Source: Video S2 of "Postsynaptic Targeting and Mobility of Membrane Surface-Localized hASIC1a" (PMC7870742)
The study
The authors build tools to label human ASIC1a at the cell surface (extracellular tags and an antibody against the channel's outer domain) and use them to examine where the channel sits on cultured cortical neurons and how it behaves there over time.

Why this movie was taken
It is the single-particle tracking recording. Cortical neurons from Asic1a knockout mice were transfected with untagged human ASIC1a and incubated live for 10 min at 37°C with a low concentration of the antibody ASC06-IgG1 coupled to Alexa 488; free antibody was washed off. Green is the antibody bound to surface hASIC1a; there is no other marker. No drug treatment is mentioned for this movie. Single panel, TIRF microscope, 60× objective, imaged at 20-30 Hz for 1 to 2 min; no clock is printed, and how the 149 frames map to real time is not stated. The scale bar has no printed length (10 µm in the related still figure, possibly not the same field).

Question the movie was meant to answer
What do individual labelled surface hASIC1a puncta do over the recording, and do they all behave alike?

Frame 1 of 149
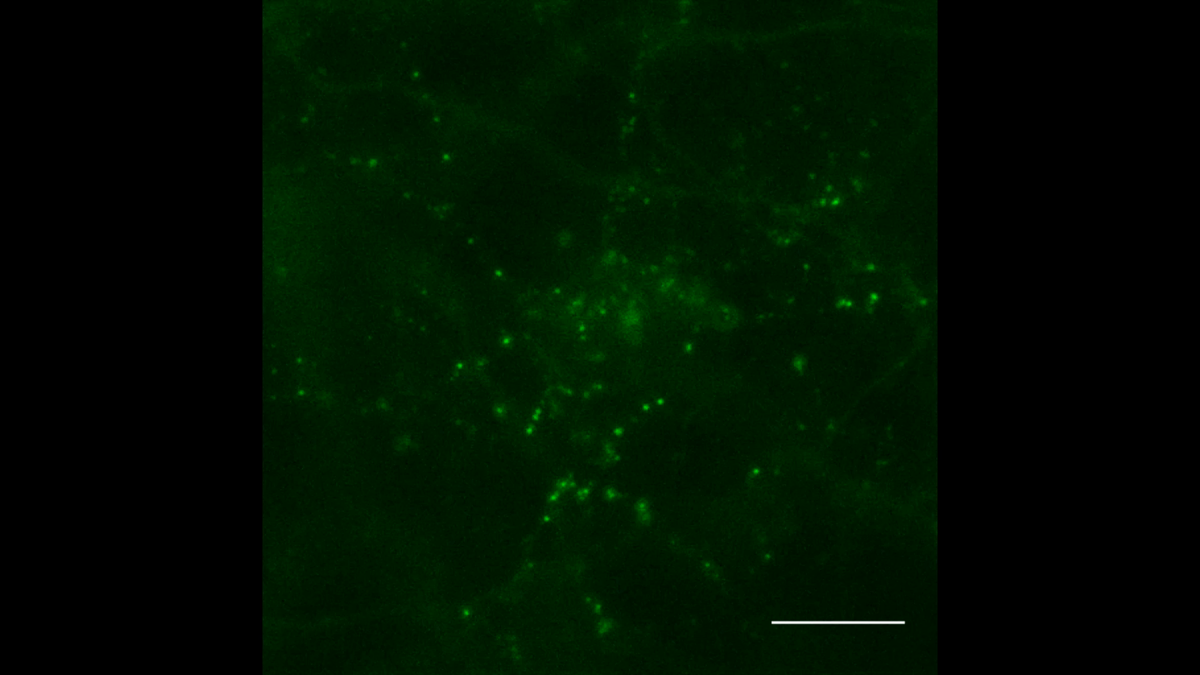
HASIC1a is a proton-gated sodium channel, a trimer whose large outer domain senses extracellular acidification, and in neurons it lies on the soma and dendrites, including spines. Because these neurons lack mouse Asic1a, the antibody should report only the transfected human channel. Sparse labelling leaves most channels unseen but lets individual puncta be followed. A membrane channel can diffuse laterally, be held by scaffolds, cytoskeleton or clathrin-coated pits, or be internalised and carried by motors, and the movie asks which of these fates each punctum shows.

At the start, labelled hASIC1a is already unevenly distributed. Discrete puncta of differing brightness line up in rows, probably along thin neurites, while a hazier, denser patch in the middle is probably the underside of a soma or thick process, partly beyond the sharp TIRF zone. Small tight puncta may hold one or a few channels; the larger, brighter ones and the short chains probably contain several, as clusters or endosomes. Bivalent IgG could itself draw trimers together, and 10 min at 37°C allows some endocytosis, so not every punctum need still be at the surface. Mobility cannot be judged from one frame; it is what the coming frames must show.

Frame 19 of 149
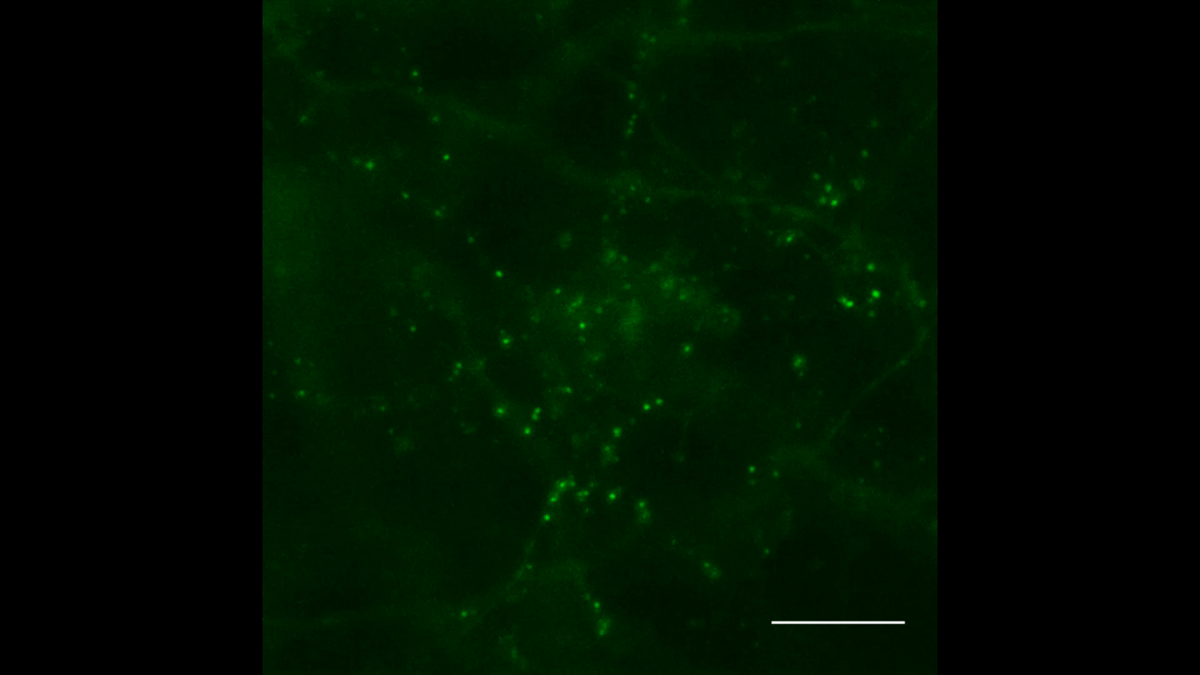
The labelled hASIC1a puncta already behave differently from one another, and most of the bright ones are held nearly in place. The spaced pair below the soma-like patch, the large spot to its right and the chain along the lower neurite keep their positions and spacing, with only small wobble. Free diffusion in the membrane should have scattered them, so these channels are probably confined by scaffolds, cortical actin or coated pits, or sit in docked endosomes; antibody crosslinking could add to this.

A minority are less settled. In the group beyond the patch's right side, two close puncta shift relative to each other, and several dim puncta near the lower edge of the patch fade or cannot be matched from one sampled frame to the next. They could be diffusing, leaving the TIRF zone or bleaching. No punctum shows a clear long directed run.

The central haze dims while faint neurites brighten and sharpen. Bleaching alone would dim both, so the focal or TIRF plane has probably shifted slightly, and the fading haze need not mean channel loss.

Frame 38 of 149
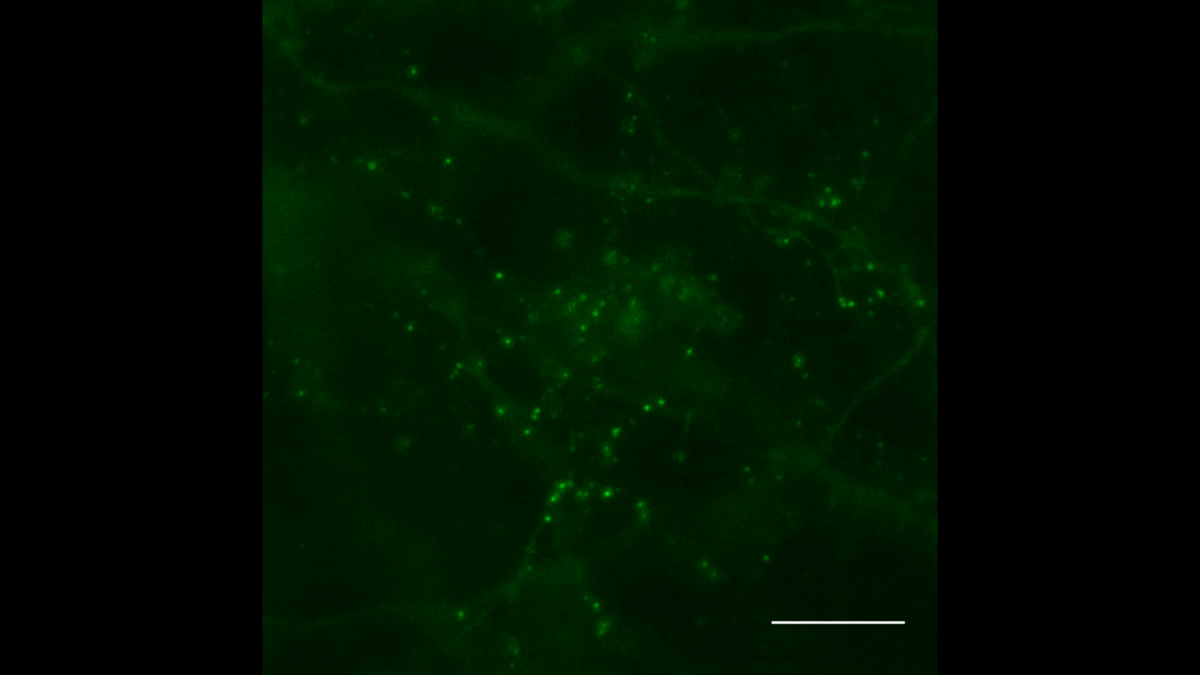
Most labelled hASIC1a stays confined, but some assemblies that looked fixed are loosening or moving, so immobility is relative. The spaced pair below the soma-like patch and the lower-neurite chain hold position, consistent with stable tethering. The clearest traveller is a dim punctum at the patch's upper right, which brightens, moves steadily inward by about 1.3 µm (if the scale bar is 10 µm) and then settles; a vesicle on a motor or a surface cluster sliding along a thin process could do this. Below the patch's left side, another punctum shifts most of a micrometre within a few frames near the end.

The bright punctum beside the lower chain creeps toward its neighbours, too slowly for a motor run if the 149 frames span the stated 1 to 2 min. It is probably a tethered cluster drifting within its confinement zone, or riding on membrane that itself moves. A tight group beyond the patch opens into two spots with a gap, so separate channel clusters probably shared this site.

A punctum well to the patch's lower right fades with little displacement, which fits bleaching or axial movement, including internalisation, better than lateral escape. Fine branches now connect several puncta, strengthening the reading that they lie on thin neurites.

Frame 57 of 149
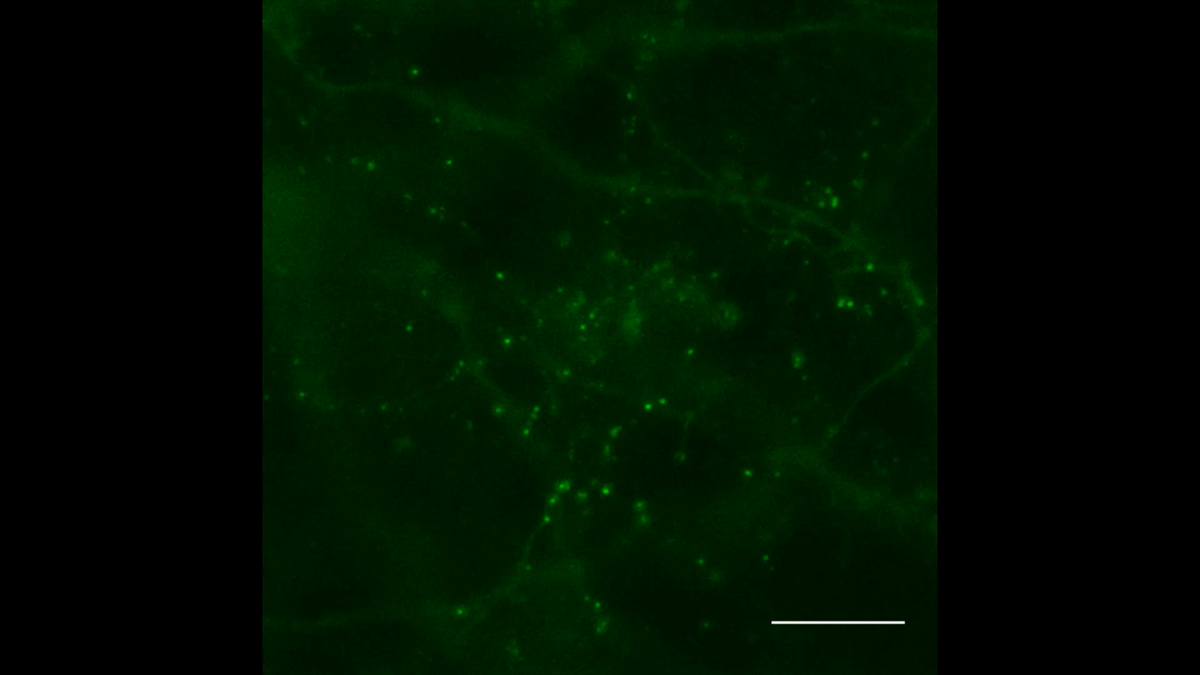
Confinement still dominates, but labelled hASIC1a assemblies are being remodelled locally. The spaced pair below the soma-like patch and the lower-neurite chain keep their arrangement, and the punctum beside that chain, which had been creeping, now barely moves. This fits movement within a bounded zone better than transport.

To the right of the patch, a dim punctum makes a one-way approach of about 2 µm (if the scale bar is 10 µm) in roughly a dozen frames and merges with the large stationary spot. It could be a vesicle reaching a docked endosome or a surface cluster captured at a trap. Well to the lower right of the patch, two dim neighbouring puncta draw together into one compact spot brighter than either. Channel clusters may be meeting at a shared trap or fusing as endosomes, though better focus could add brightness. Farther below, another close pair separates slightly and one member blurs, so neighbouring puncta are not rigidly coupled.

Other sites lose signal: several small puncta inside the patch and a pair along the branching neurites to its right dim with little displacement. Bleaching, axial movement or internalisation could explain this, and one label cannot separate them.

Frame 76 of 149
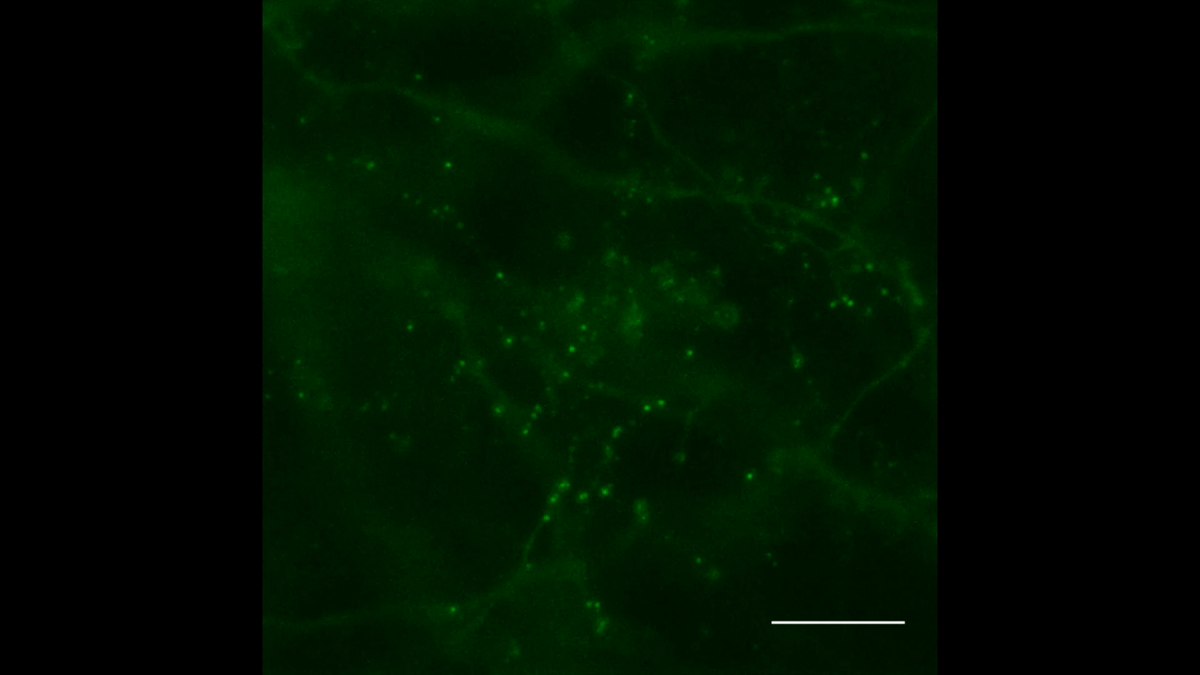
Labelled hASIC1a now shows a wider range of mobility, although confinement remains the commonest state. The spaced pair below the soma-like patch and most of the lower-neurite chain barely move, so their tethering outlasts repeated sampling.

Within the patch's lower left, one punctum passes close to a stationary neighbour, then shifts progressively away. If its identity holds in this crowded area, it is the clearest mobile candidate so far: a cluster released to diffuse, or a vesicle on a short excursion. At the far lower left, another punctum creeps steadily along its neurite, as expected if the process restricts movement to its axis; slow drift of a tethered cluster or of the neurite itself could look the same.

Beyond the patch's right side, a tight pair opens early into three puncta, one standing apart. Several channel clusters probably shared this site and are only loosely coupled. A bright punctum near the upper-left neurite shifts slightly while dimming, compatible with bleaching or axial movement.

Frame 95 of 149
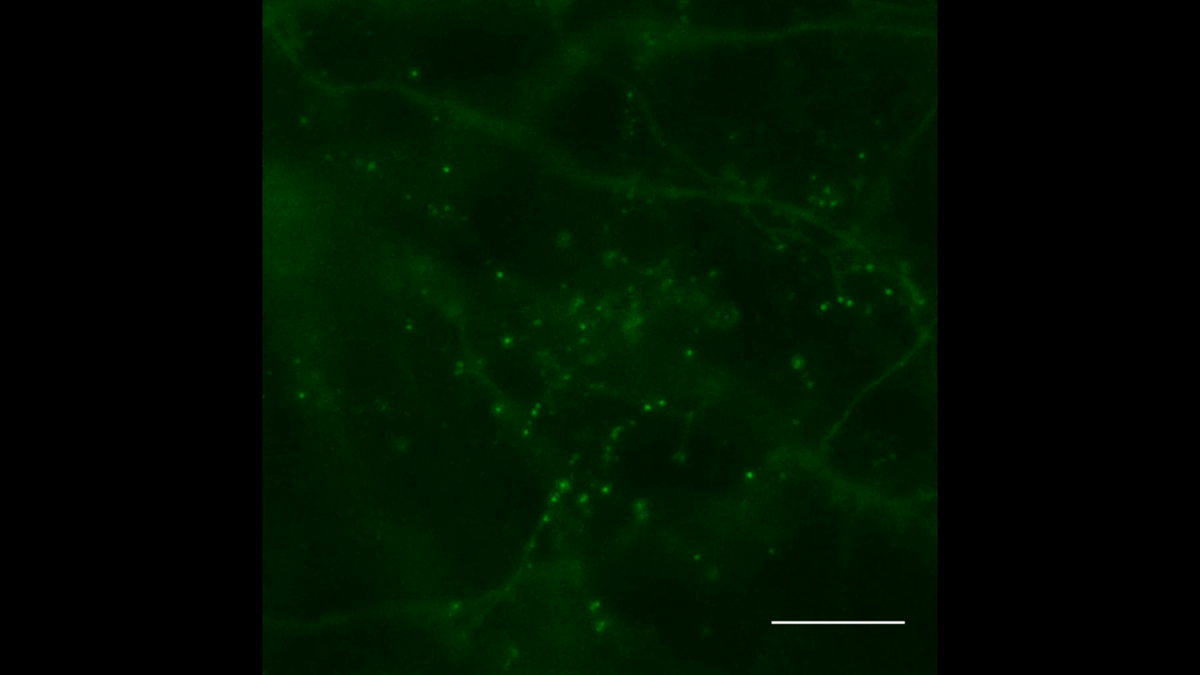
Labelled hASIC1a now gives its clearest excursion, against a background that is still mostly confined. In the patch's lower left, the mobile candidate reverses direction: it approaches the stationary neighbour, passes beside it midway through the interval, then continues at a fairly steady pace, dimmer, toward a brighter group farther into the patch, covering about 4 µm if the scale bar is 10 µm. The neighbour stays put, so stage or focus drift cannot explain this. Steady progress along nearly the same path out and back suits a vesicle carried by motors, and motor-driven cargoes commonly pause and reverse (PMC10662051). If the 149 frames span the stated 1 to 2 min, its pace of a few tenths of a micrometre per second would also suit motors. Movement along a narrow strip of surface membrane is not excluded; the antibody cannot tell surface from internalised channel.

The three-punctum group beyond the patch's right side spreads further as its outer member moves away. Near the bottom, a close pair draws together until the two overlap, so clusters both separate and approach. The spaced pair below the patch and most of the lower-neurite chain remain held, showing that mobility differs between neighbouring sites.

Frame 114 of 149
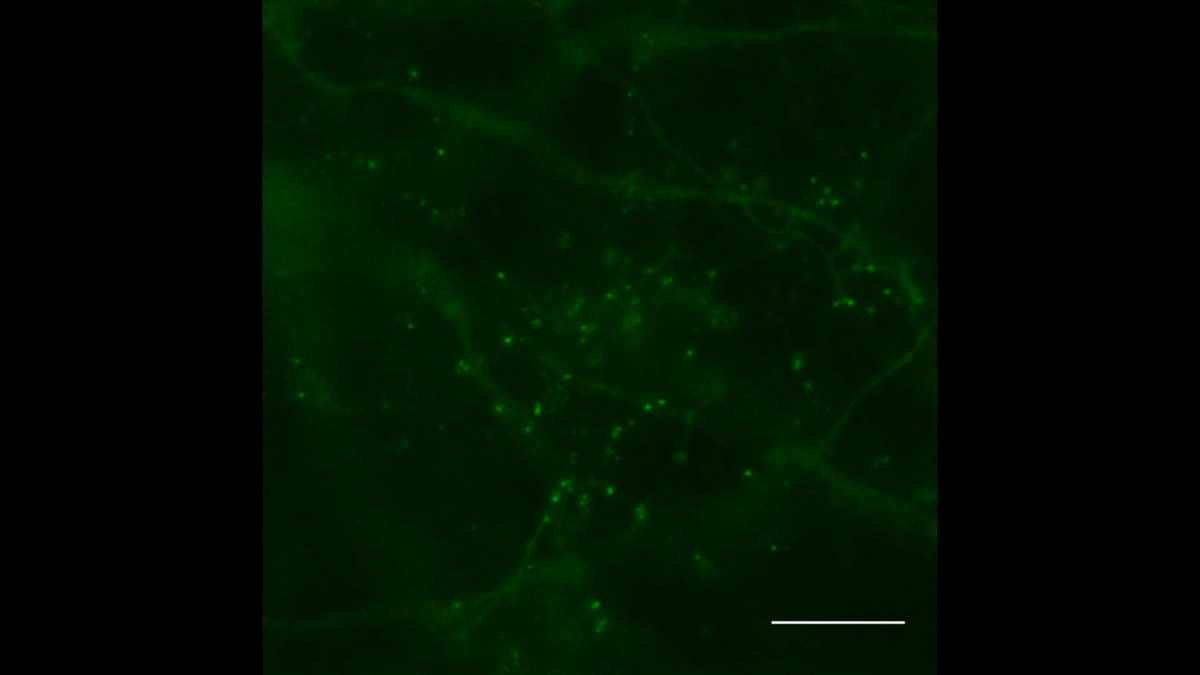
Labelled hASIC1a switches between held and moving states in both directions. The patch's traveller reaches the brighter group farther into the patch early in the interval and then stays there, so a moving punctum can be captured. Meanwhile the bright punctum below the upper-left neurite, which had only crept slowly until now, hovers for about the first half and then advances roughly 1.5 µm (if the scale bar is 10 µm) in the opposite direction to its creep. The bright punctum to its left barely shifts, so drift is unlikely. A vesicle engaging a motor, or a surface cluster escaping a trap along a thin process, could do this. One short run cannot separate these, nor tell surface from internalised channel.

Beyond the patch's right side, the outer member of the three-punctum group comes back toward the other two. That return suggests a bounded excursion rather than the lasting dispersal the last note implied. At the patch's lower left, two adjacent puncta in a short row become one brighter spot, probably by meeting at a shared site, although unresolved neighbours would look the same. The spaced pair below the patch remains tethered, and the lower-neurite chain is largely held.

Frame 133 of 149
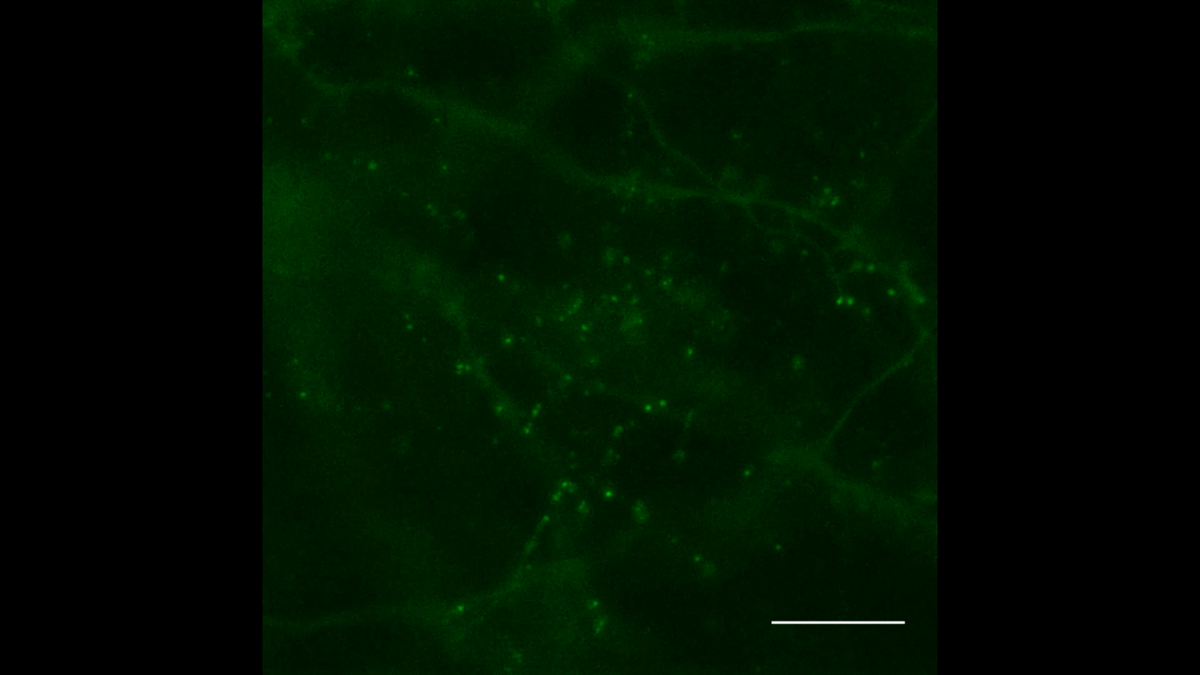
The labelled hASIC1a punctum below the upper-left neurite turns back: after its advance it retraces most of its path in small steps across the interval, dimming at the end, while its left-hand neighbour stays put. An out-and-back excursion argues against sustained one-way transport. It fits a surface cluster moving within bounds, a vesicle changing direction, or a mobile stretch of membrane carrying the channel.

At the patch's upper right, the punctum that had moved inward and then stayed held begins to move outward along the same line, so holding is reversible. To the right, a small satellite that had sat apart from the large spot returns to it. The three-punctum group becomes two separate spots early on, and the left one about doubles in brightness, which favours its returning member having joined a neighbour over one punctum fading. The spaced pair below the patch and most of the lower-neurite chain remain tethered.

Several puncta lose signal almost in place, including the large spot to the patch's right, by about 40%, and a bright one to its lower right. Stable puncta elsewhere dim only by about a tenth, so local axial movement or focus change is likelier than bleaching, and internalisation is not excluded.

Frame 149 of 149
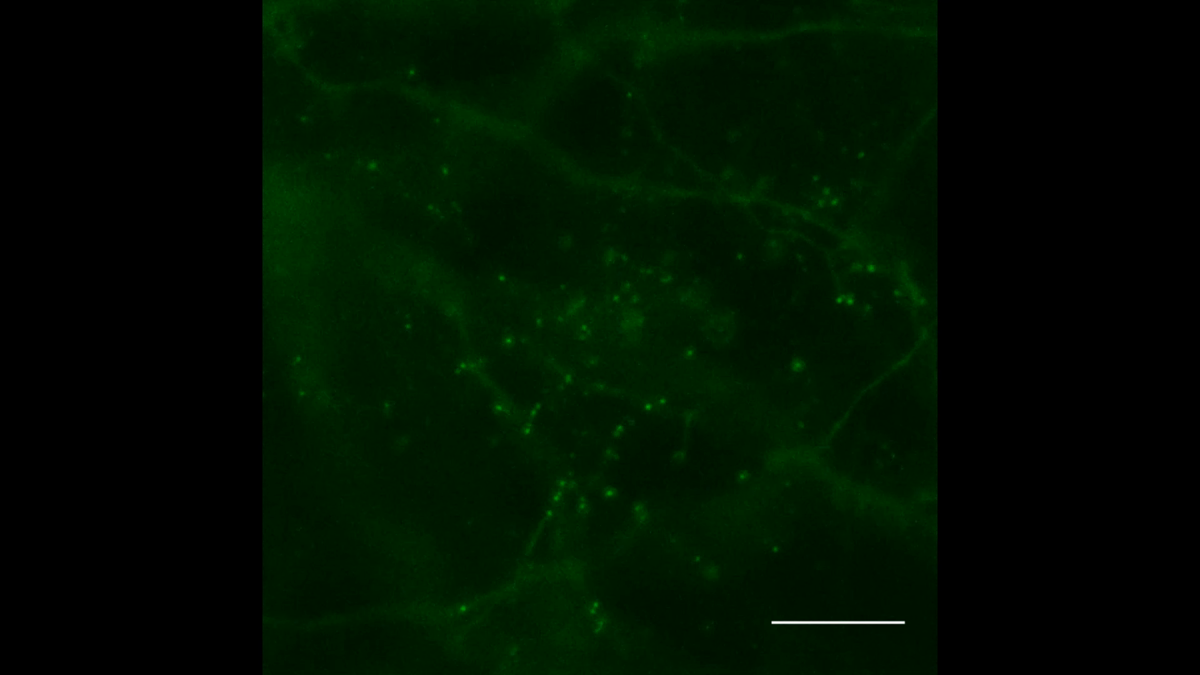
Labelled hASIC1a ends the movie mostly confined, with a minority moving. To the right of the soma-like patch, the punctum released from its hold brightens and keeps moving outward at a steady pace, ending about 2.5 µm from where it was held (if the scale bar is 10 µm), while the spaced pair below the patch and the nearby bright pair barely move. Slow vesicle transport or surface movement along an unseen thin process could explain this. One neurite punctum of the lower chain also inches along its process. The punctum below the upper-left neurite, back near the start of its excursion, now nearly stops, which suggests alternating mobile and held states.

The large spot to the patch's right becomes compact and bright again almost in place, so its fading was mainly reversible axial movement or focus change, not bleaching. Near the bottom and at the patch's lower left, puncta that had merged into single spots separate again, so they had shared a site without fusing for good.

Overall, the puncta do not behave alike. Of 38 initially bright puncta that could be followed almost to the end, 29 stayed within about 0.2 µm of their mean position; some creep, and a few switch state. Whether the movers are surface clusters or endosomes remains unresolved.

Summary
HASIC1a is a trimeric proton-gated sodium channel. In a neuron's membrane it can diffuse, be held by scaffolds, actin or coated pits, or be internalised and carried. Antibody-labelled channels begin unevenly distributed (frame 1), as puncta in a soma-like patch and in rows probably following thin neurites. Real time per frame is unknown.

By frame 19 most bright puncta are held, and the spaced pair below the patch barely moves through frame 149. A minority make directed runs. One in the patch runs past a stationary neighbour (frames 60 to 76), reverses at 76, passes it again and stops farther into the patch by about frame 98. Another, at the patch's upper right, moves inward (22 to 36), is held, then moves outward (122 to 149). A dim one merges with the large spot to the patch's right by about 56.

The punctum below the upper-left neurite creeps slowly one way, advances the other way between frames 105 and 114, then returns by about 134 and nearly stops: a back-and-forth excursion. Some signal loss is bleaching, focus change or axial movement; the large spot fades between 114 and 133 and returns by 149.

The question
Partly answered. Individual hASIC1a puncta do not behave alike. Most stay confined: of 38 initially bright puncta that could be followed almost to the end, 29 stayed within about 0.2 µm of their mean position (if the scale bar is 10 µm). Some creep, such as one beyond the patch's right side that moves progressively outward from frame 1 to 149. A few switch between held and moving states, and close puncta separate and rejoin.

The movie does not show why. Tethered surface clusters, docked endosomes and antibody stuck to the coverslip would all look stationary, and one label cannot separate surface from internalised channel. Steady runs and a sharp reversal favour motor-driven vesicles for the fastest mover, since late endosomes in dendrites move both ways (PMC10035078), but do not prove it. Identities of dim puncta in crowded areas stay uncertain, and no firm diffusion coefficient or speed follows without a time base.

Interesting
1. A far lower-left punctum creeps along its neurite until frame 76, then returns most of the way by 149. It could be a channel cluster confined within a membrane segment, or the neurite itself moving. Moderately sure of the return, unsure of the cause. Test: co-image a membrane marker and disrupt actin.

2. The upper-right patch punctum leaves along the same line by which it arrived, after about 85 frames held. This could be release from a trap or a vesicle pausing between motor runs. Fairly sure it is one punctum, though it dims while moving. Test: acid-strip or quench surface antibody, and depolymerise microtubules.

3. The close pair near the bottom becomes one spot by frame 114 and lengthens into two again by 149. Clusters may share a trap without fusing. Fairly sure of the shape change; overlap or focus could mimic it. Test: monovalent Fab, removing antibody crosslinking, with a clathrin or scaffold marker.

